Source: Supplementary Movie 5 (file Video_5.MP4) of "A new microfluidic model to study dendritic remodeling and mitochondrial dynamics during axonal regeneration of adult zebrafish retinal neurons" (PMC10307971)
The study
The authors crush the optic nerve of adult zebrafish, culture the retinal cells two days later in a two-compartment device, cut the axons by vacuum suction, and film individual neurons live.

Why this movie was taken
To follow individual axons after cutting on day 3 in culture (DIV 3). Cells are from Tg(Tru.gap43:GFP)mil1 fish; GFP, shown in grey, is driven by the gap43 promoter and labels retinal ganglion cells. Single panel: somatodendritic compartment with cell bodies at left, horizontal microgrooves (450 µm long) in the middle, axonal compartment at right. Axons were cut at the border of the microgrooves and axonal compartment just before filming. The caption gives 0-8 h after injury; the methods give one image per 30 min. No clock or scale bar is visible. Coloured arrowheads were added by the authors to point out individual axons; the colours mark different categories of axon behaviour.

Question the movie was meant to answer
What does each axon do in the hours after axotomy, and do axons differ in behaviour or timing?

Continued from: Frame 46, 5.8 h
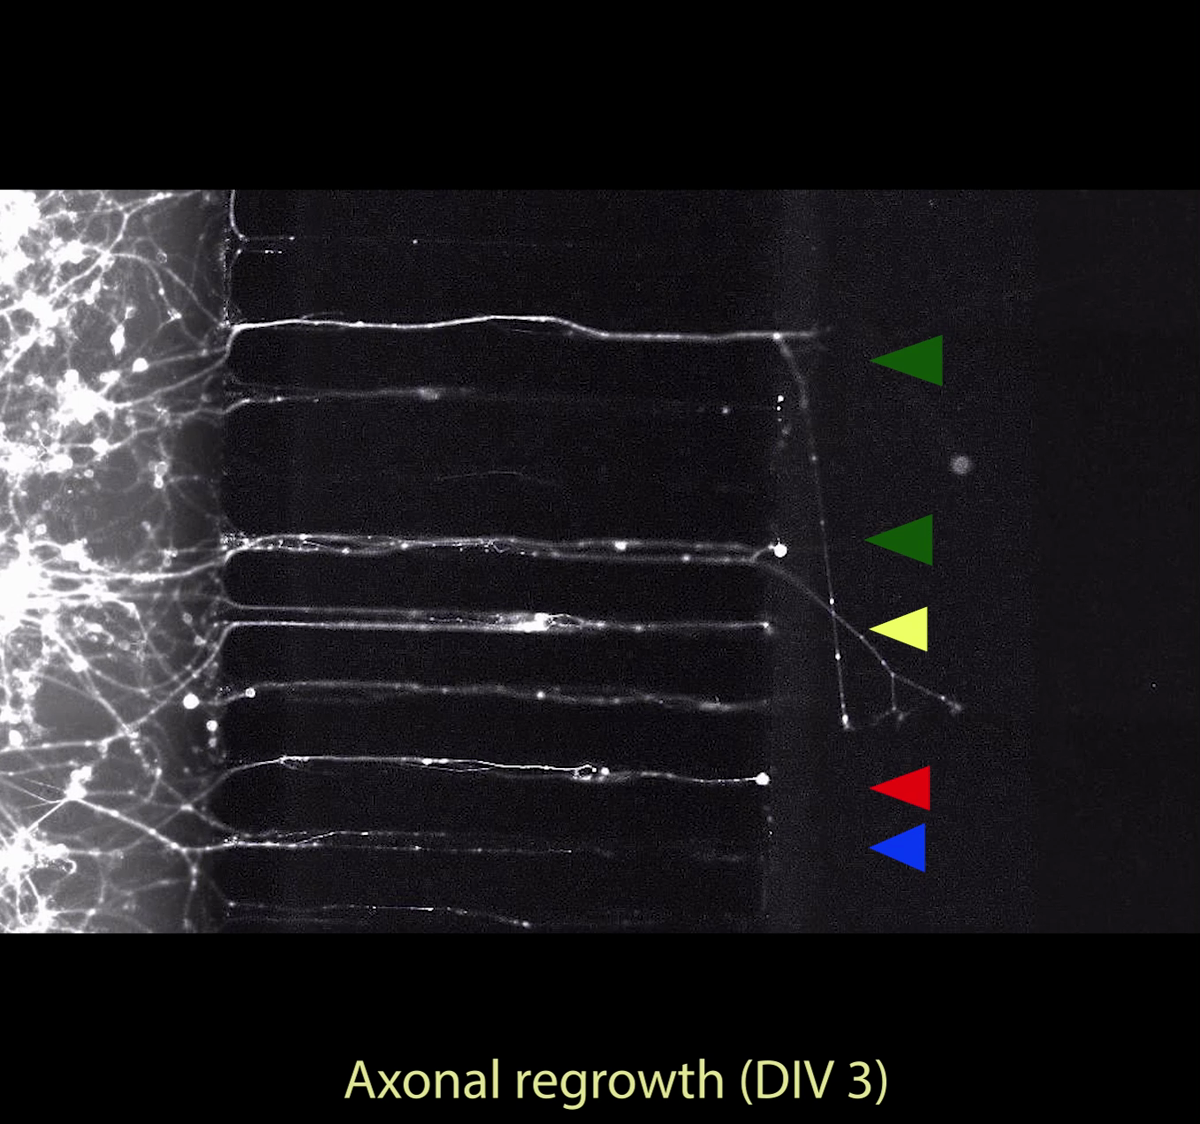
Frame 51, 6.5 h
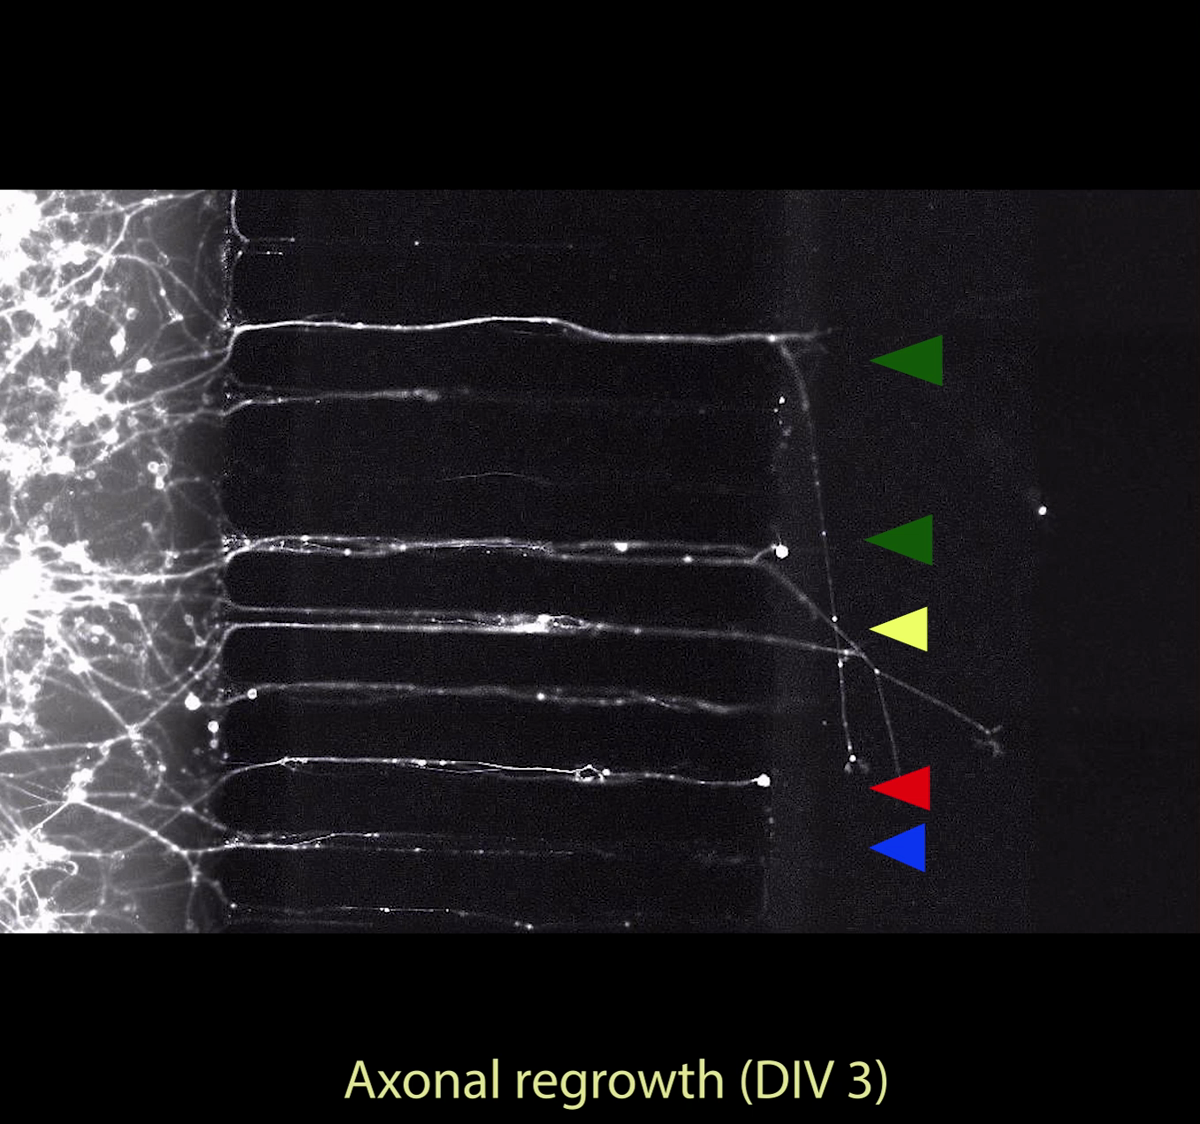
The yellow-marked axon has resumed growth after its apparent pause at the groove exit. It now extends about 75 µm into the axonal compartment, so the compact tip was not a permanent stall. Its leading end crosses the uppermost axon and meets the second axon's shaft. Contact with a neighbour could guide it along that shaft, but this may be a simple crossing.

The second axon feeds both arms of its fork: the main tip gains about 40 µm and stays splayed, while the side branch gains at least 45 µm before the arrowhead hides its end. Its curved shaft has pulled straight and the fork has shifted slightly toward the soma side, suggesting that tension from the growing arms is being balanced along a weakly attached shaft. The uppermost axon advances about 30 µm.

The red-marked bulb neither extends nor retreats further. Its soma may be supplying too little material, or its tip may lack the organised microtubules needed for a growth cone; this movie cannot distinguish these. The blue-marked axon has a different problem: its distal shaft remains a row of faint fragments, so recovery would have to start from the bright stretch nearer the soma. The thin process leaving that stretch persists but does not clearly advance.

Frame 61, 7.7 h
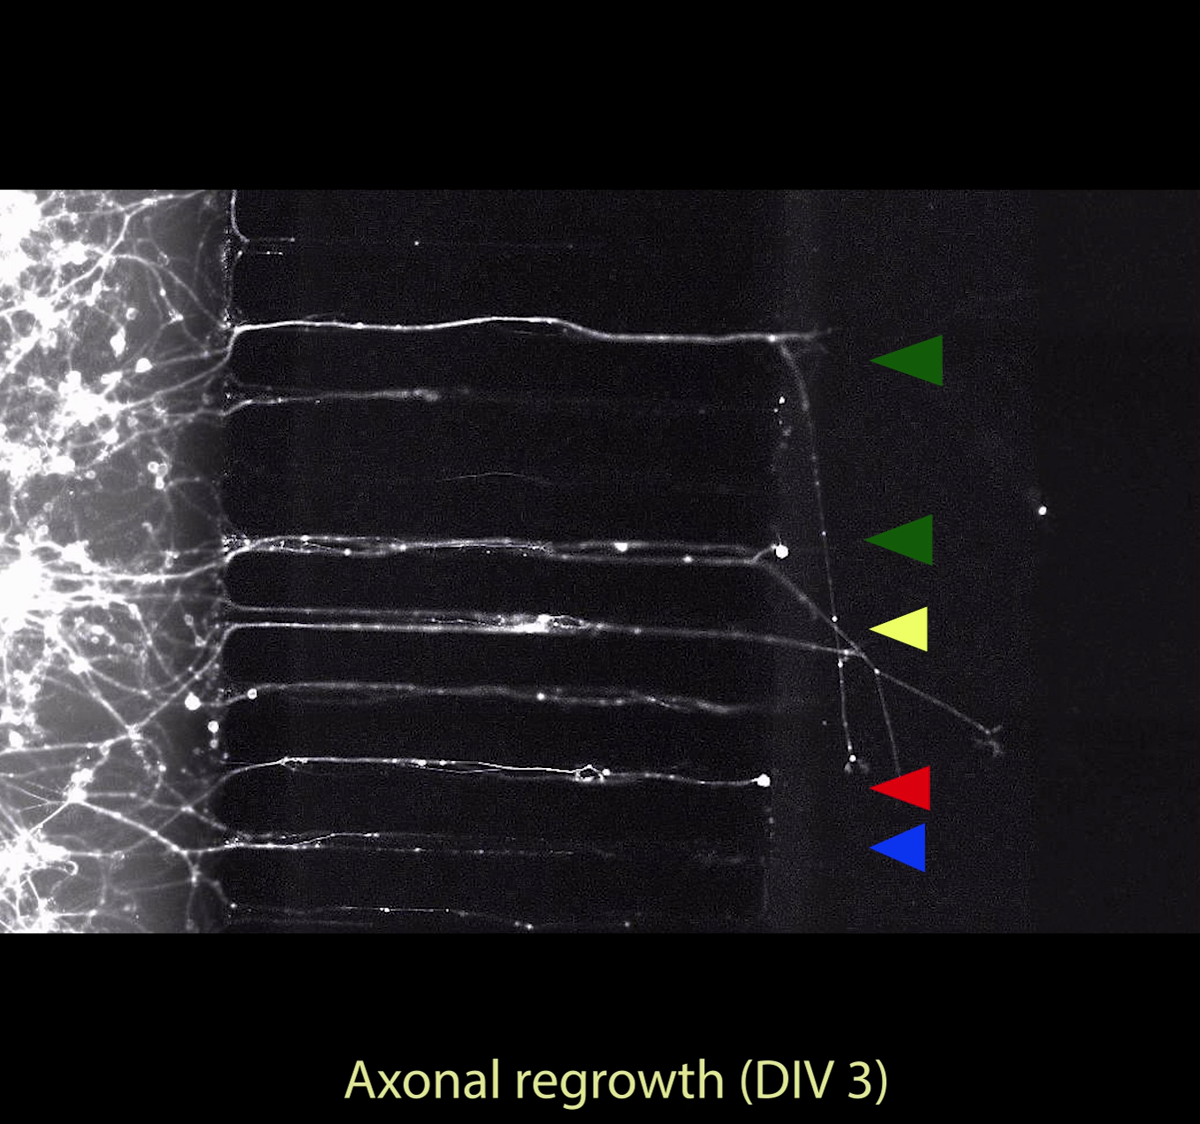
No axon visibly grows, retracts or fragments over this interval. Even the splayed growth cones of the second axon and every bead along the shafts keep exactly the same form, which living, recently advancing tips would not do for an hour. The last recorded image is probably being held, so this stillness is not evidence that regrowth has reached a plateau or that the crossing axons have stabilised one another.

The axons are therefore still known only in the states already described. The uppermost and second axons have regrown far into the axonal compartment, the yellow-marked axon has emerged from its groove as probable new outgrowth, the red-marked axon still ends in its bulb, and the blue-marked axon has fragmented distally. Since all are labelled by the gap43 reporter, promoter activity alone does not predict prompt regrowth. Differences in local damage or in supply from the soma probably contribute.

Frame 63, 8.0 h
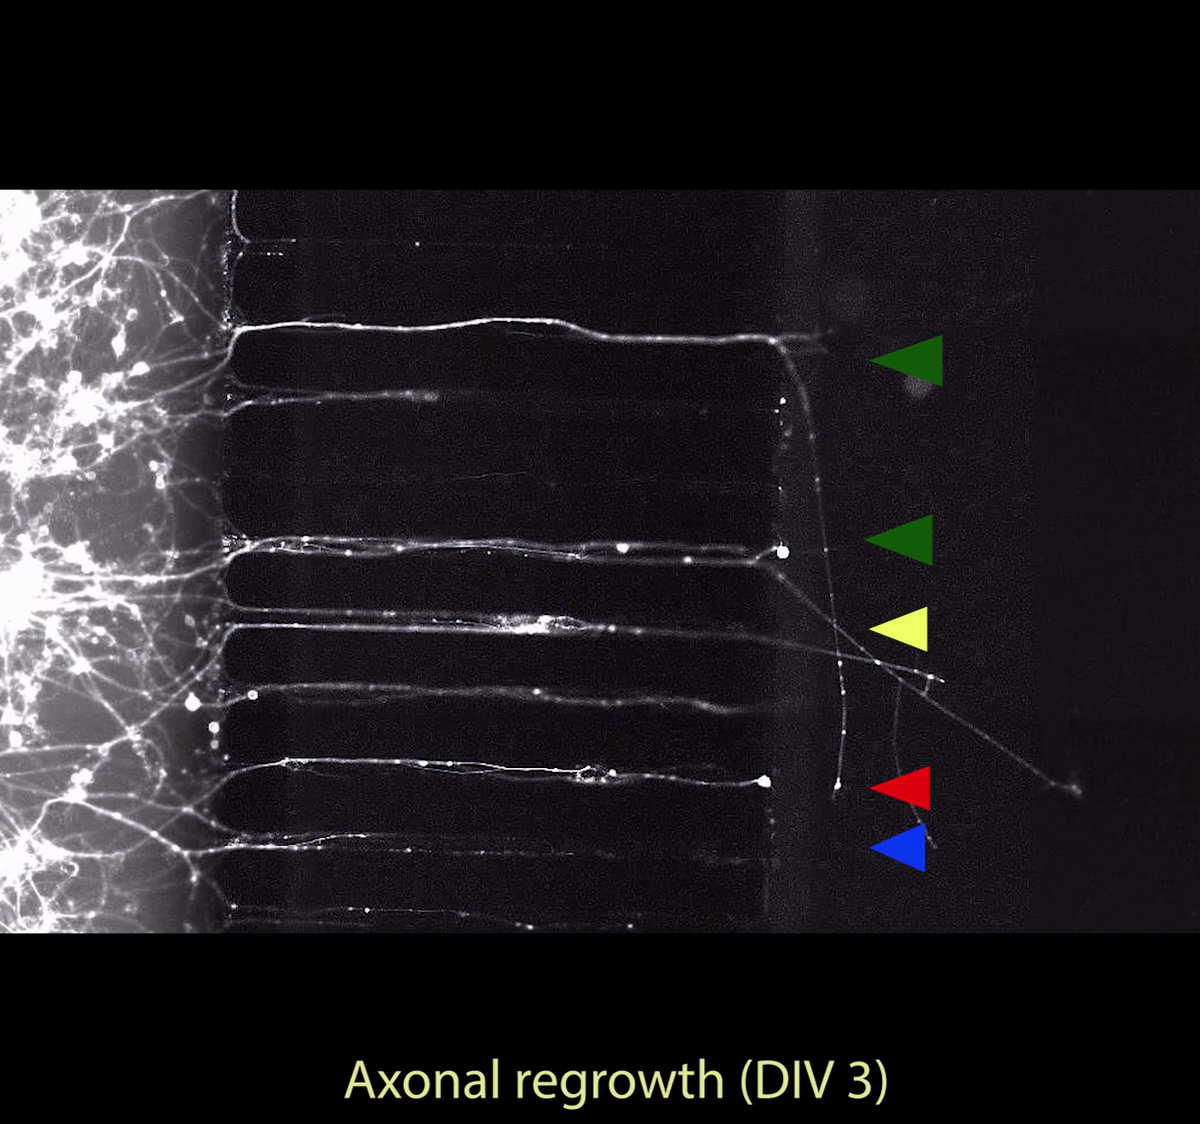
The leading axons are still regrowing at the end of filming. The second axon's main tip gains about 80 µm and its side branch now emerges beyond the red arrowhead, so both arms are still supplied. Their fork has shifted about 20 µm outward, suggesting that the main growth cone is pulling on a weakly attached shaft.

The yellow-marked axon advances about 70 µm, crossing the second axon's shaft instead of following it. A short link now joins the two near its tip, probably a filopodium or small branch adhering to the neighbour. The uppermost axon gains only about 20 µm and its splayed tip has become compact, suggesting slowing or partial collapse, though the yellow-marked axon resumed growth from a similar state.

The red-marked bulb stays where it stopped, about 10 µm behind its starting point. The blue-marked axon's distal fragments remain without refilling, and the thin process from its surviving part has not lengthened clearly. Late growth remains selective, although axons that have not yet regrown might still do so after filming ended.

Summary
After losing their distal axons, adult ganglion cells must reseal each stump and build a growth cone, using membrane and cytoskeleton supplied from the soma. At 0.0 h the axonal compartment was nearly empty, with stumps ending in bulbs, fibres fading inside grooves and one axon still reaching past the exit. That uppermost axon had lengthened by 2.2 h and reached roughly 350-400 µm beyond its groove by 8.0 h, slowing late. By 4.4 h the second axon had sent out a process beside its persistent bulb. It forked by 5.8 h and extended more than 300 µm by 8.0 h. The yellow-marked axon appeared inside its groove by 3.7 h, beside an older faint fibre, then emerged and crossed the second axon; it is probably new outgrowth, as the authors class it, not a regrowing stump. The red-marked bulb never advanced, slipped back about 9 µm by 4.4 h and then held. The blue-marked axon dimmed at its end by 3.7 h and fragmented along about 190 µm by 4.4 h, without refilling. The file holds only eight different images, so these times are approximate.

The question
The movie answers partly. Axons clearly differ: two regrow far into the axonal compartment, one probably grows out for the first time, one stays blocked at a slightly retracting bulb, and one fragments. Onset of regrowth is staggered too, visible by 2.2 h for the uppermost axon and 4.4 h for the second. Comparing 0.0, 2.2, 3.7, 4.4, 6.5 and 8.0 h shows this best. Exact delays and speeds are uncertain, because eight images across 8 h would be more than an hour apart on average and are held for unequal times. The uppermost axon may have extended a spared process, and shared grooves obscure which axon grew. Five marked axons cannot give frequencies, and the movie does not reveal why they differ.

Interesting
First, the second axon's outgrowth leaves about 20-25 µm behind a bulb that persists to 8.0 h. Regeneration may bypass a damaged tip by shaft sprouting. I am moderately confident, since a groove neighbour could have grown past. Sparse membrane labelling with EB3 imaging every few seconds would test continuity and microtubule entry.

Second, the uppermost axon's short branch at the groove exit barely changes while its other branch extends hundreds of micrometres. Branches may compete for supply. The difference is clear but the cause is a guess. Laser-cutting the growing branch, with transport imaging, would show whether the short one then grows.

Third, a thin process leaves the blue-marked axon's shaft by 3.7 h, before the shaft beyond it fragments at 4.4 h, and reaches about 55 µm. The neuron may start a replacement sprout before its old axon is lost. My confidence is low to moderate, because a neighbouring fibre in the groove could be peeling away. Single-cell labelling with imaging every few minutes would show whether the two share a shaft and which event comes first.

